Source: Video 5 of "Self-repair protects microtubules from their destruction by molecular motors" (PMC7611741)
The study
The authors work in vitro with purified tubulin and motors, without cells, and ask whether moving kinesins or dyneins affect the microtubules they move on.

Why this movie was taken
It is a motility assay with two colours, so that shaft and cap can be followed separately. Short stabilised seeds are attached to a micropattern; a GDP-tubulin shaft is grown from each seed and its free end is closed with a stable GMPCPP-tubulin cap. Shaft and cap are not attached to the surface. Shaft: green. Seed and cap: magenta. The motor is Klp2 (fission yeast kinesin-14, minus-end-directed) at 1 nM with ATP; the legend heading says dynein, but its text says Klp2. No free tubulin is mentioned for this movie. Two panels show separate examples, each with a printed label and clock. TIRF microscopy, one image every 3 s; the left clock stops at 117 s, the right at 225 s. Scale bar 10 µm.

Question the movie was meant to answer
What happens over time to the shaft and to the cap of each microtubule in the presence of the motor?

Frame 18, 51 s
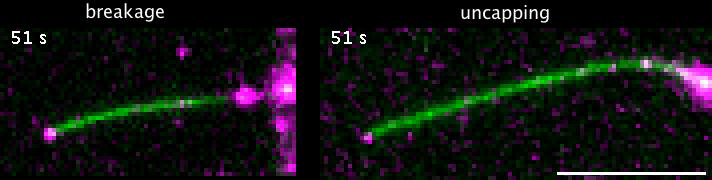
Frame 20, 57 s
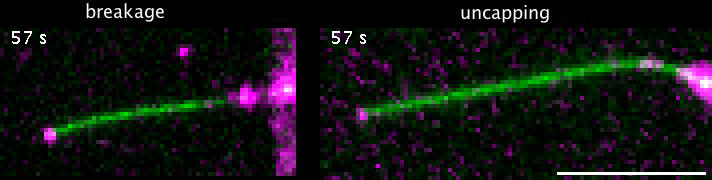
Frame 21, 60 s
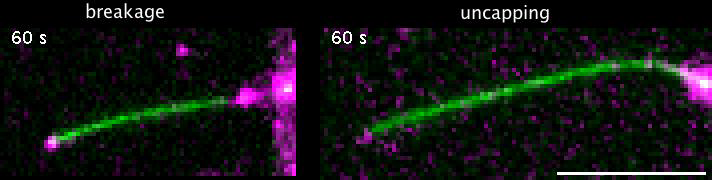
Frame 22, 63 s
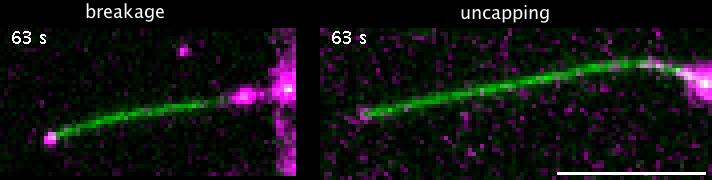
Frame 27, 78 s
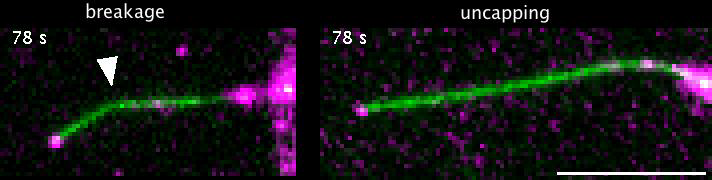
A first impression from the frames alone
The hinge site is bent the same way for tens of seconds before it sharpens. Seen: the shaft is nearly straight at 0-24 s. From about 30 s it curves in one direction, and in the sampled frames from 45 to 75 s the cap stays on that side. At 60-75 s the two arms on either side of the later hinge already differ by about 10° (my reading of the sheets), and at 78 s by nearly 30° over about 1 µm. Established: thermal bending of a uniform rod should change sign and spread along its length. Inference: one side of the lattice may have softened or lost tubulin well before the visible hinge, so bend asymmetry could forecast where a shaft breaks. The notes treat this period as ordinary thermal bending.

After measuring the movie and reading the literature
Microtubule slowly bends where it later breaks
In one filmed microtubule the future break point bent slowly and always to the same side for about a minute before kinking, but only 2 of 9 comparable sites in a second movie showed such a long warning.

No motor-free or no-ATP break could be examined, so nothing here ties the bend to the motor. As a forecast it also fails most of its own test: in Movie 4, 2 of 9 traced kink or break sites bend steadily in one direction for about 30 s or more, 3 give 9-15 s, and 4 are abrupt or part without a bend.

What is seen, in one shaft, is real. A microtubule held by its seed should wobble to both sides. The left-hand shaft of Movie 5 instead leans one way at the later hinge in all 26 frames before it kinks. Its bend rises from about 3° in the first 24 s through 4° and 5° to 7°, then jumps to about 26° at 78 s. Growth there is about three times that of a stretch nearer the seed (difference p=0.011), although that stretch drifts too. The neighbouring shaft, which loses its cap without breaking, shows no comparable drift in 972 overlapping windows. Field drift is about 1-2 px. The first reader's straight start and onset near 30 s are not supported: the bend was there from 0 s and grew gradually.

The mechanism is untested. A lasting local change of rest shape fits best, because shapes are nearly uncorrelated between 3 s frames. But the two signs expected of lattice loss or softening are both absent: green signal does not dip specifically at the hinge, and the bend does not fluctuate more there. Slow rotation or surface contact of a naturally curved shaft remains a serious rival. Steady one-sided bends of 5-15° also sit at places that did not break. No bright spot lingers at the hinge. In Movie 4, microtubule 4's fluorescence fell at 9-12 s, before its steady bend, so bending is not generally the earlier sign.

The source paper partly has this. It reports local fluorescence loss before most breaks, and its Figure 1E legend marks bending before weakening and breakage in gliding. Figure 2H shows this microtubule, only once kinked. Figures 4 and 5 and the supplementary pages were not viewed; the supplement was searched by keyword. The nearest paper opened, on laser damage, found that microtubules bent by more than 10° typically broke; a 2026 buckling study found no kinked intermediates. What is left is a slow, sub-10° phase measured in one shaft, with two partial parallels: a modest new case of a known kind.

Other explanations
(1) Intrinsic curvature with slow rotation about the axis, or surface contact of the free arm: about 33%. FOR: 3° the same way at 0 s; the control stretch drifts too (p=0.017); TIRF gives a projection; steady one-sided bends occur where nothing broke: right panel near the seed, about -5°, same sign in all 61 frames; Movie 4 microtubule 1 x=108 (-6 to -15°) and microtubule 4 x=160 (about -9°). AGAINST: growth centred on the later hinge.
(2) Ordinary thermal bending: about 10%. FOR: frame scatter of 1-2°. AGAINST: 26 of 26 same sign; no equal drift on the control shaft.
(3) A motor cluster pulling at the hinge: about 5%. A moving magenta spot appears at 75 s, about 2 µm seedward of the hinge, moving away; none dwells at the hinge. Motor labelling in this movie is not established.
(4) Drift, splice or tracking artefact: about 2%.

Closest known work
PMC7280784 (Aher 2020, opened, keyword passages), the nearest: laser-damaged microtubules that bent by more than 10° typically broke; some straightened. Same: bend at a damaged site before a break. Differs: laser damage at a chosen point, with free tubulin. Left as new: a slow sub-10° bend, followed over about 75 s in one motor-assay shaft without laser damage.
PMC13159159 (kinesin buckling 2026, opened, keyword passages): no kinked or softened intermediate before breakage and no progressive curvature increase; speaks against generality, though under imposed buckling.
PMC7611741 (source, opened): bending before breakage in gliding; fluorescence loss before breaks.
PMC13345139 (opened, keyword): no relevant passage.
PMC9719553 and PMC6053307 (abstracts only): imposed bending causes breaks; softening at large strain.

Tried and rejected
Against the reading: no hinge-specific green dip and no raised variance; bend at the hinge unrelated to cap position (rho -0.12, p=0.57); same-shaft control stretch drifts the same way (p=0.017); 7 of 9 Movie 4 sites lack the long warning; in Movie 4 some positions shift by more than 5° within 30 s in microtubules 1, 2, 4 and 5 (2-17% of positions; in 5 the largest, 6.2°, is not at a counted break site; the noisy trace of 4 includes its hinge), so the shift alone is not specific; Movie 4 microtubule 4 lost fluorescence before it bent steadily.
Discarded: first right-panel trace (wrong start, 10° noise; redone). Parts of frames 27-29 are unreliable and used only for hinge angle and place. Movie 4 left microtubule of panel 3 had no localisable hinge and is outside the count of 9. Not tested: trend with the last pre-kink frame removed; multiplicity across sites. Searches on severing enzymes gave nothing on bending.

